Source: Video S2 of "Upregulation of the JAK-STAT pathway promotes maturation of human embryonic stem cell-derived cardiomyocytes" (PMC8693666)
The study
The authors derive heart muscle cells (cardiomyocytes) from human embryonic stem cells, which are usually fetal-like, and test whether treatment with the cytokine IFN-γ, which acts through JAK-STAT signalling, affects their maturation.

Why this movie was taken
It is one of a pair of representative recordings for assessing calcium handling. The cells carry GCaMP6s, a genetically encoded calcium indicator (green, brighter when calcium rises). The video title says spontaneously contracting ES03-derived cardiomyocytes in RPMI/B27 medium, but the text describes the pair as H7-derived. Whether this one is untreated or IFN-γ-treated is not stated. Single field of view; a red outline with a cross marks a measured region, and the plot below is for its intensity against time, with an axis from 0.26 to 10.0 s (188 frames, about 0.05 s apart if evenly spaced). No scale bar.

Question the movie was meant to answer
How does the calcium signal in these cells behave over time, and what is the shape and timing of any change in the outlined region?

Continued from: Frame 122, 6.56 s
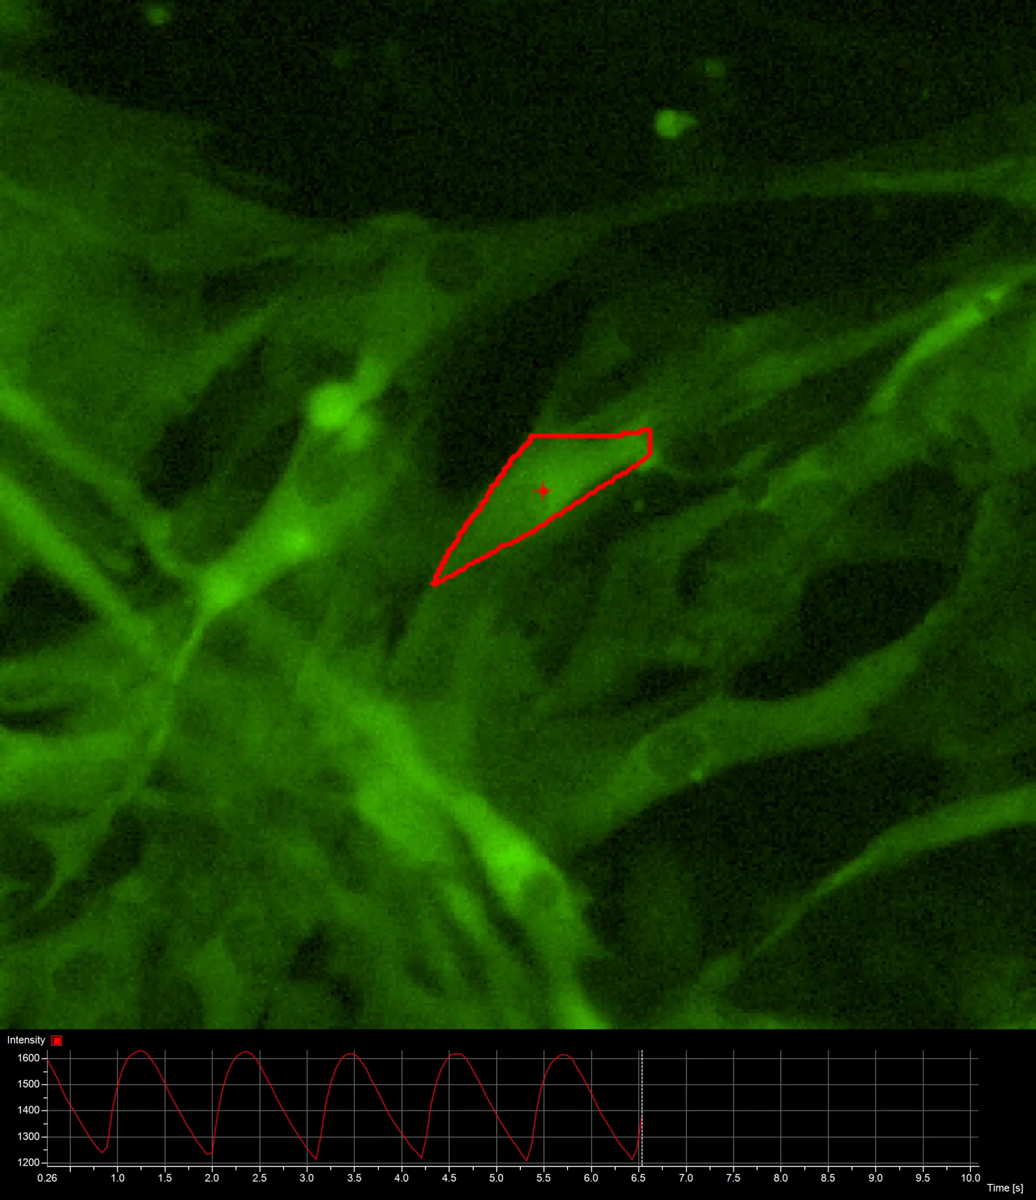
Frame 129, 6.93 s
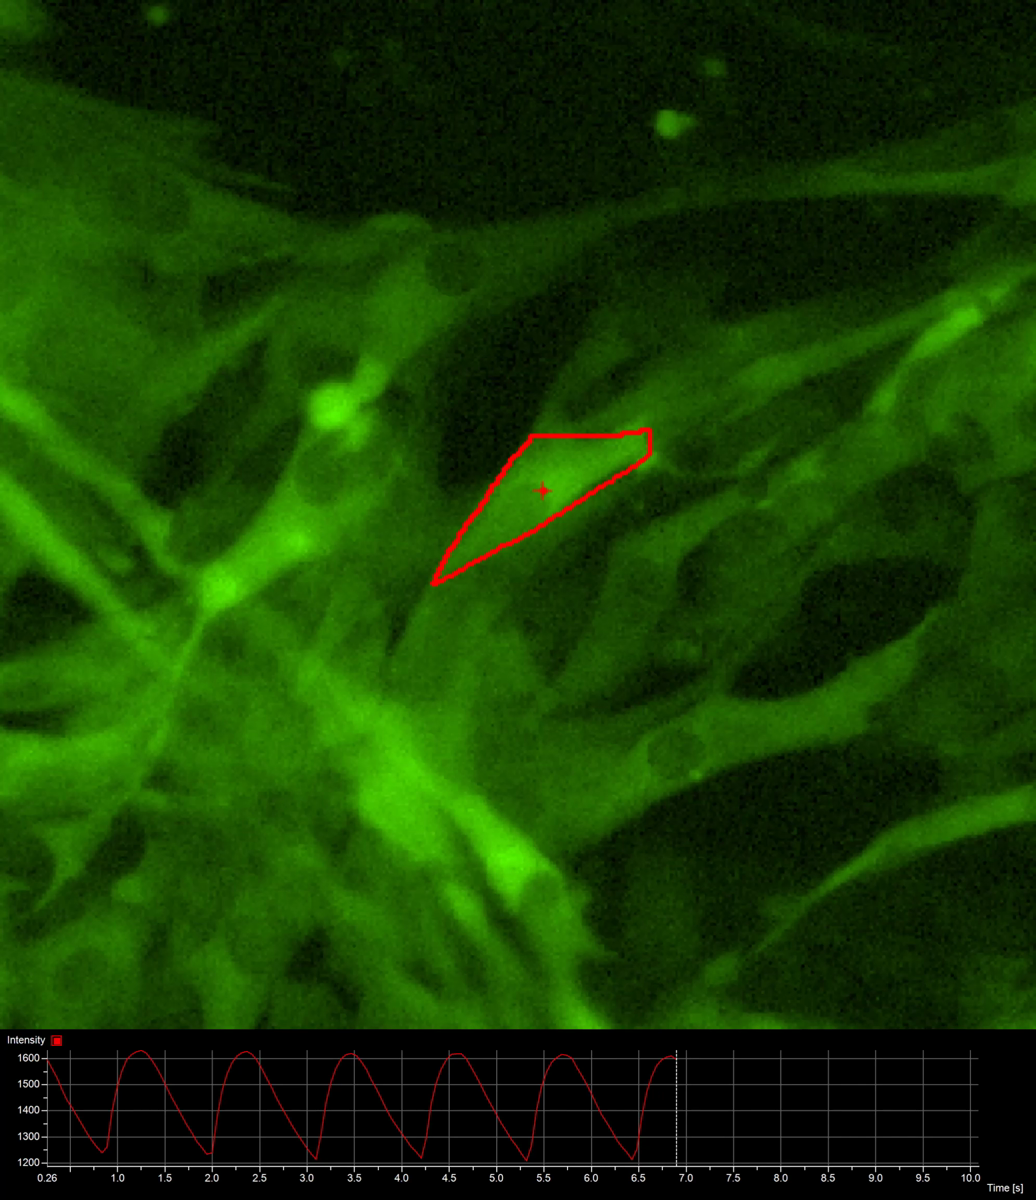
The cardiomyocytes complete the upstroke of their sixth full beat and reach the turn where clearance catches up with calcium entry and release. In the outlined cell, GCaMP6s climbs steeply from about 1,370, slows after roughly 6.65 s and rounds over near 1,610 at about 6.85 s. The peak again comes about 1.1 s after the last, so pacing holds. Peaks have slipped about 20 units since the first upstroke, but troughs are also lower than the first two, so transient size shows no clear trend and weaker release need not be invoked.

Neighbouring cells brighten together while the isolated round body stays steady. The thin process is crisp through about 6.65 s, then softens by 6.8-6.9 s, and a nuclear outline in the cells beyond the outlined cell blurs too, all while fluorescence is near maximum. The cells themselves also move back: they lose nearly half of their displacement between 6.6 s and the fluorescence peak. Neither dimming nor brighter surroundings can produce that, so relaxation begins before GCaMP6s reports calcium loss.

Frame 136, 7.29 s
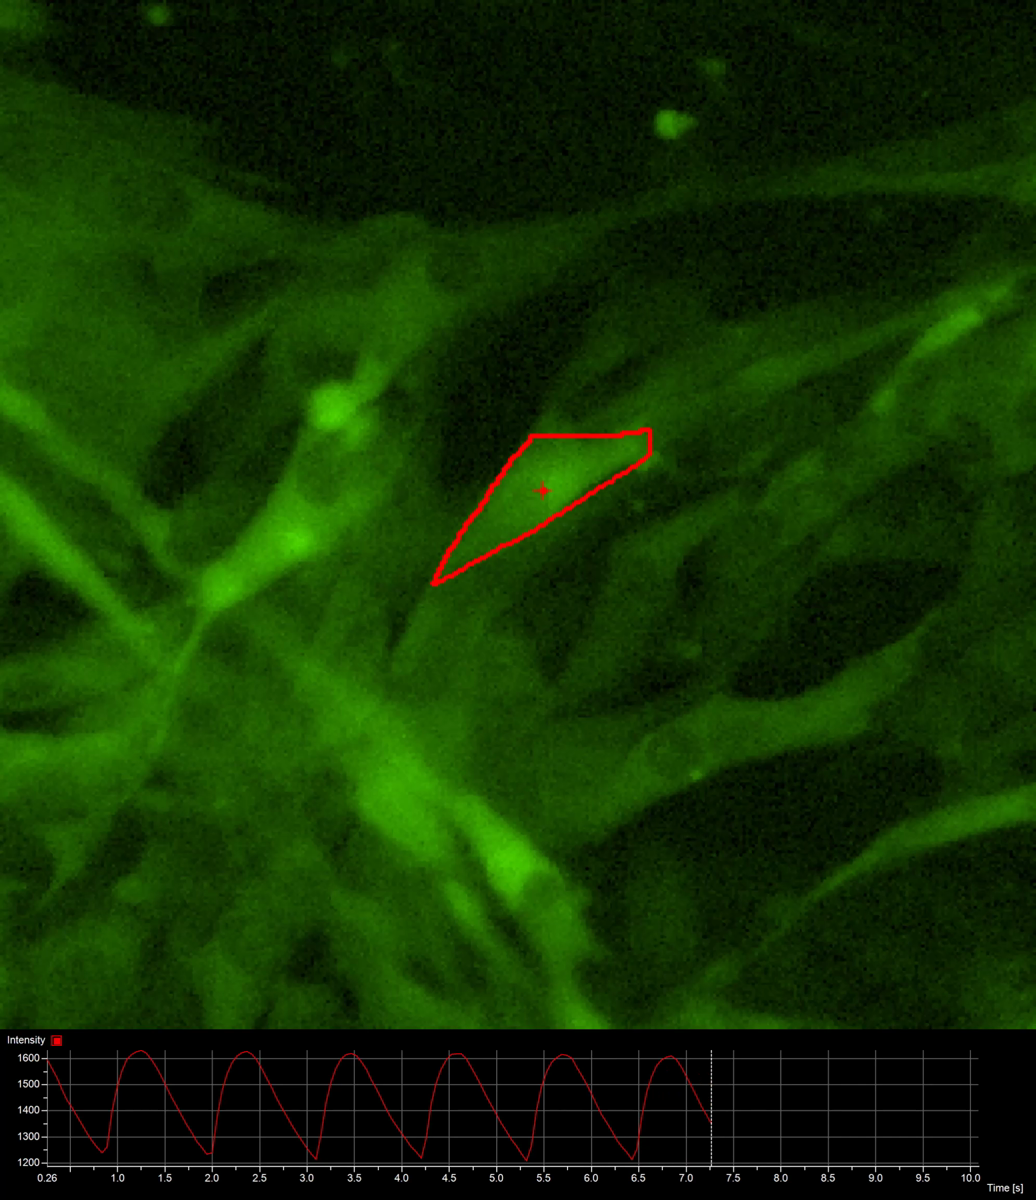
The cardiomyocytes are steadily clearing calcium from their sixth full beat, and this decline closely repeats the fifth. In the outlined cell, GCaMP6s turns down gently near 1,605, then falls on an almost constant slope to about 1,355 by 7.27 s. One 1.1 s cycle earlier it stood near 1,360, so the signal falls along nearly the same course each beat. Such repeatability suggests similar calcium loads and stable removal, but if the sensor's slow unbinding sets this slope, differences in SERCA or exchanger activity would be hidden.

Cells across the network dim together while the isolated round body stays steady, so clearance remains coordinated, as expected if one shared excitation started it. The cells were only about half relaxed when this decline began. They slide back smoothly, without an abrupt shift, and are almost at rest by the end of the interval, as the lower part of the thin process and several nuclear outlines fade. Mechanical relaxation is thus ending while about a third of the fluorescence transient remains. The trough has not yet been reached.

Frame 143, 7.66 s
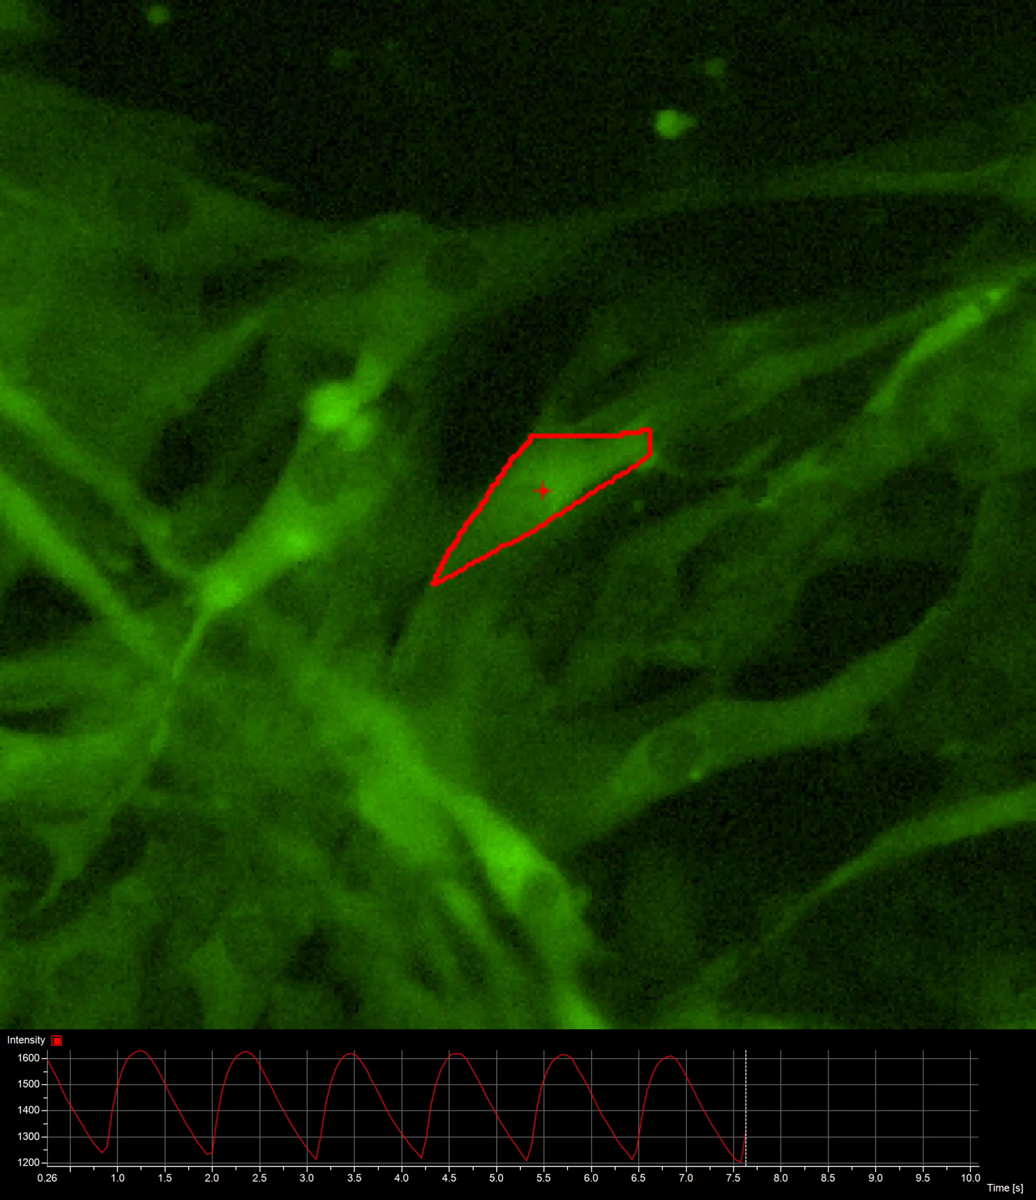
The cardiomyocytes finish clearing calcium from their sixth full beat and start the seventh. In the outlined cell, GCaMP6s falls from about 1,355 to a trough near 1,205 at about 7.57 s, then regains roughly 90 units almost at once, consistent with abrupt channel opening and reticulum release against slower removal. Six trough-to-trough cycles average about 1.12 s, or 53–54 beats per minute, so the pacemaker is steady.

This is the lowest trough yet. Troughs have dropped about 35–40 units but peaks only about 20, whereas bleaching alone should lower peaks at least as much, and the isolated round body has not dimmed. Movement, coarse sampling or a slightly fuller fall may contribute.

Neighbouring cells brighten together. The thin process begins to sharpen at its upper end within about 0.03 s of the trough, while surrounding cells are still near their dimmest, and is crisp along its length by about 7.63 s. Cells across the field have made most of their contraction movement by then, with little of the fluorescence rise completed. This again fits shortening at the foot of the transient.

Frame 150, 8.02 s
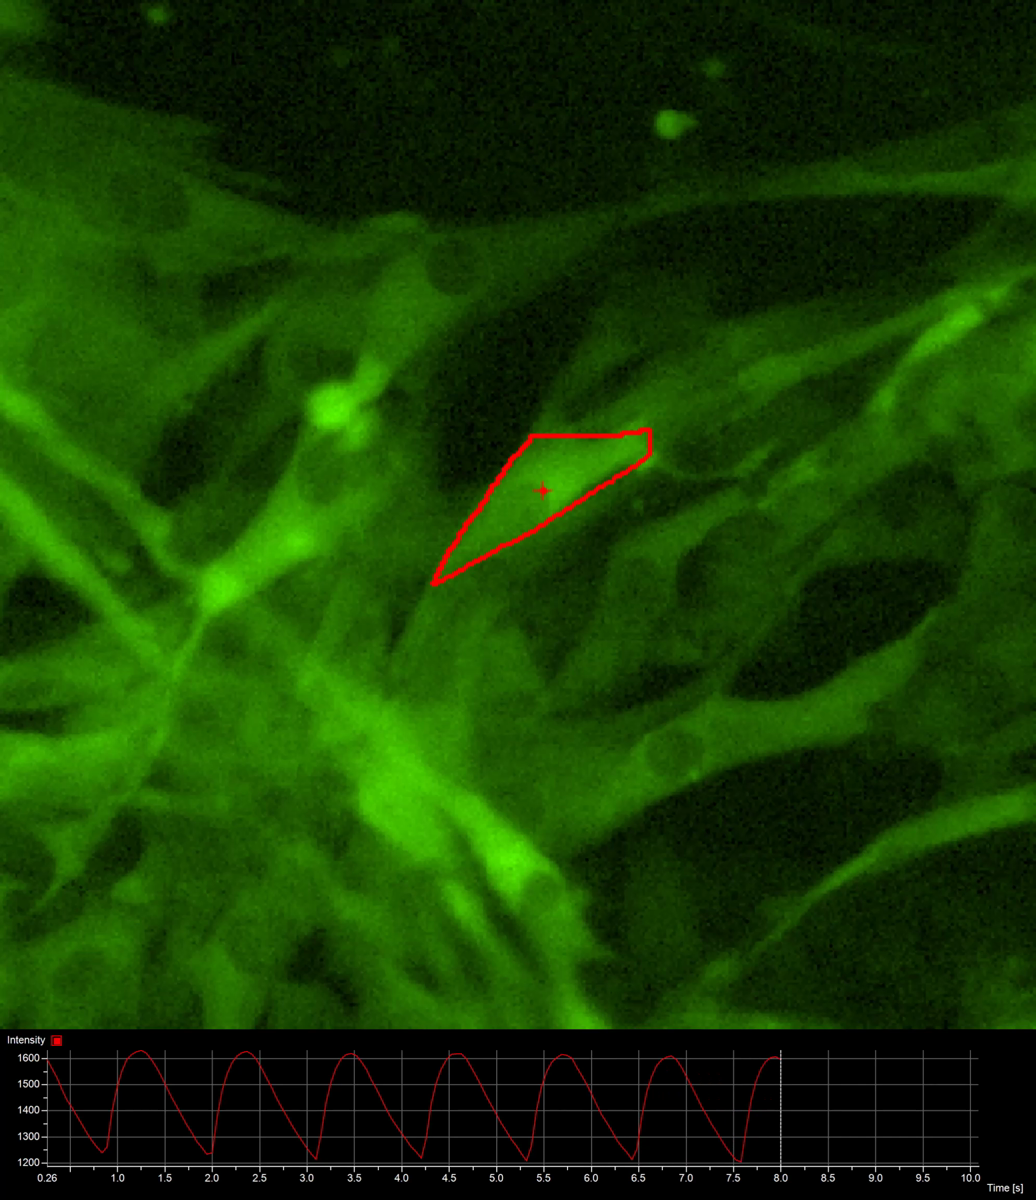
The cardiomyocytes fill their cytosol for the seventh full beat and reach the turn where clearance balances entry and release. In the outlined cell, GCaMP6s rises from its trough near 1,205, climbing steeply until about 7.75 s, then rounds over near 1,605 at about 7.95 s. The peak again comes 1.1 s after the last, so pacing holds.

Peaks have slipped about 25 units since the first upstroke, but the rise from trough to peak is still about 400, as large as at the start. The drift therefore looks like a small fall in the whole signal, perhaps from movement or some bleaching, and gives no sign of weaker release.

Neighbouring cells brighten together while the isolated round body stays steady. Several nuclei beyond the outlined cell now stand out darkly, as expected when the cytosolic sensor lights up around them. The thin process is crisp early and only slightly softer by the end, but the cells as a whole reach full displacement by about 7.7 s and are halfway back at the fluorescence peak, just as in earlier beats. Early relaxation therefore holds in this beat too.

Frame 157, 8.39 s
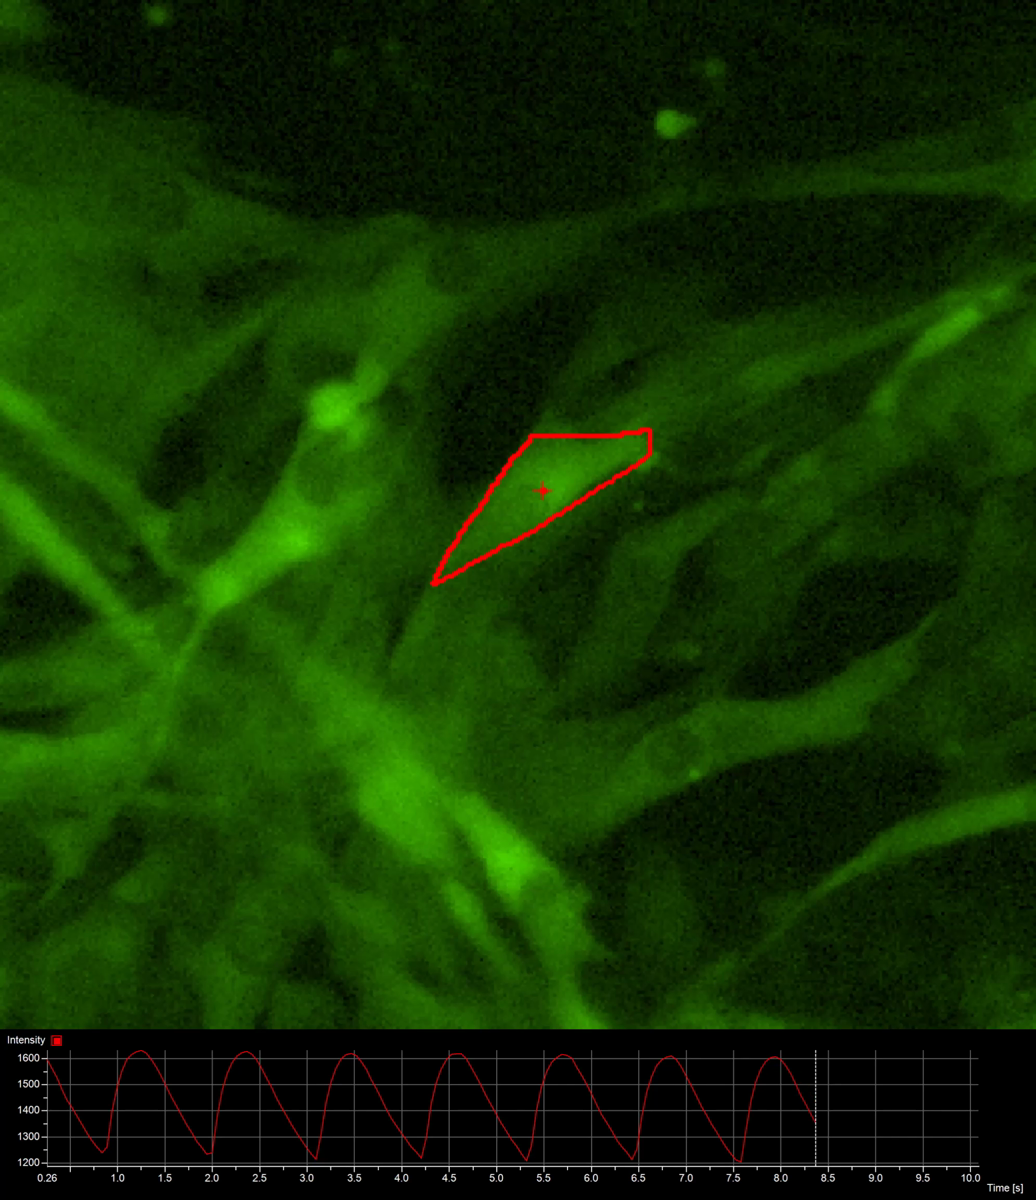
The cardiomyocytes pass from peak calcium into steady clearance of their seventh full beat. In the outlined cell, GCaMP6s turns over gently near 1,600, then falls on a nearly constant slope to about 1,360 by 8.37 s. The two previous beats stood at 1,355-1,360 at this same phase, so the signal falls along the same course each time, with no sign of slowing or calcium overload. SERCA and the sodium-calcium exchanger probably remove the calcium, but the sensor's slow unbinding could mask differences in their speed.

Cells across the network dim together while the isolated round body stays steady. The cells slide from about half contracted back close to rest, and the thin process and nuclear outlines soften as they go. A bright spot between the spread cells beyond the outlined one was faint and smeared near peak contraction and now regains its contrast, though the light around it is falling. It is probably a granule or sensor clump returning to focus as the cells relax. A second spot beside a nucleus keeps the same excess brightness throughout and only looks clearer because its surroundings darken.

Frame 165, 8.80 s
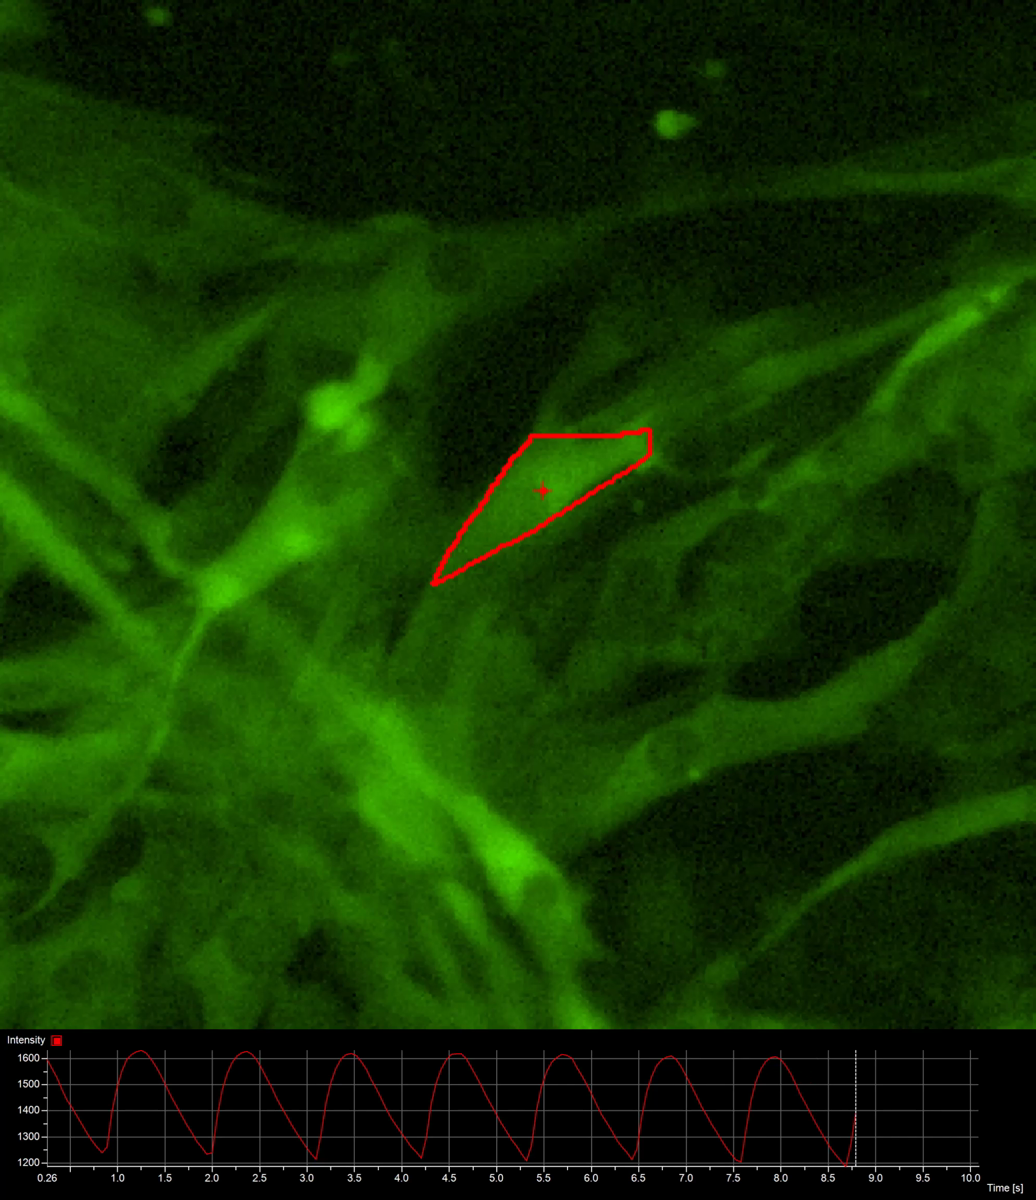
The cardiomyocytes finish clearing calcium from their seventh full beat and launch the eighth. In the outlined cell, GCaMP6s falls from about 1,360 to a trough near 1,195 at roughly 8.7 s, then regains nearly 200 units within about 0.1 s. Calcium entry and reticulum release again outpace the preceding removal, although slow sensor unbinding exaggerates the contrast. Seven trough-to-trough cycles still average about 1.12 s, so pacing is steady. This trough is slightly the deepest yet, continuing the small downward drift; movement, some bleaching or a fuller fall remain possible.

Neighbouring cells brighten together. The thin process is soft at 8.65 s, sharp along its length by 8.75 s while its surroundings are still dim, and crisp at 8.80 s as gaps between the spread cells also gain clear edges. This again fits shortening at the foot of the transient. The spot between the spread cells stays clear through the end of the decline and loses about half its contrast as this contraction begins, the reverse of its recovery during relaxation, so it does move with the beat. The spot beside the nucleus stays distinct and does not report movement.

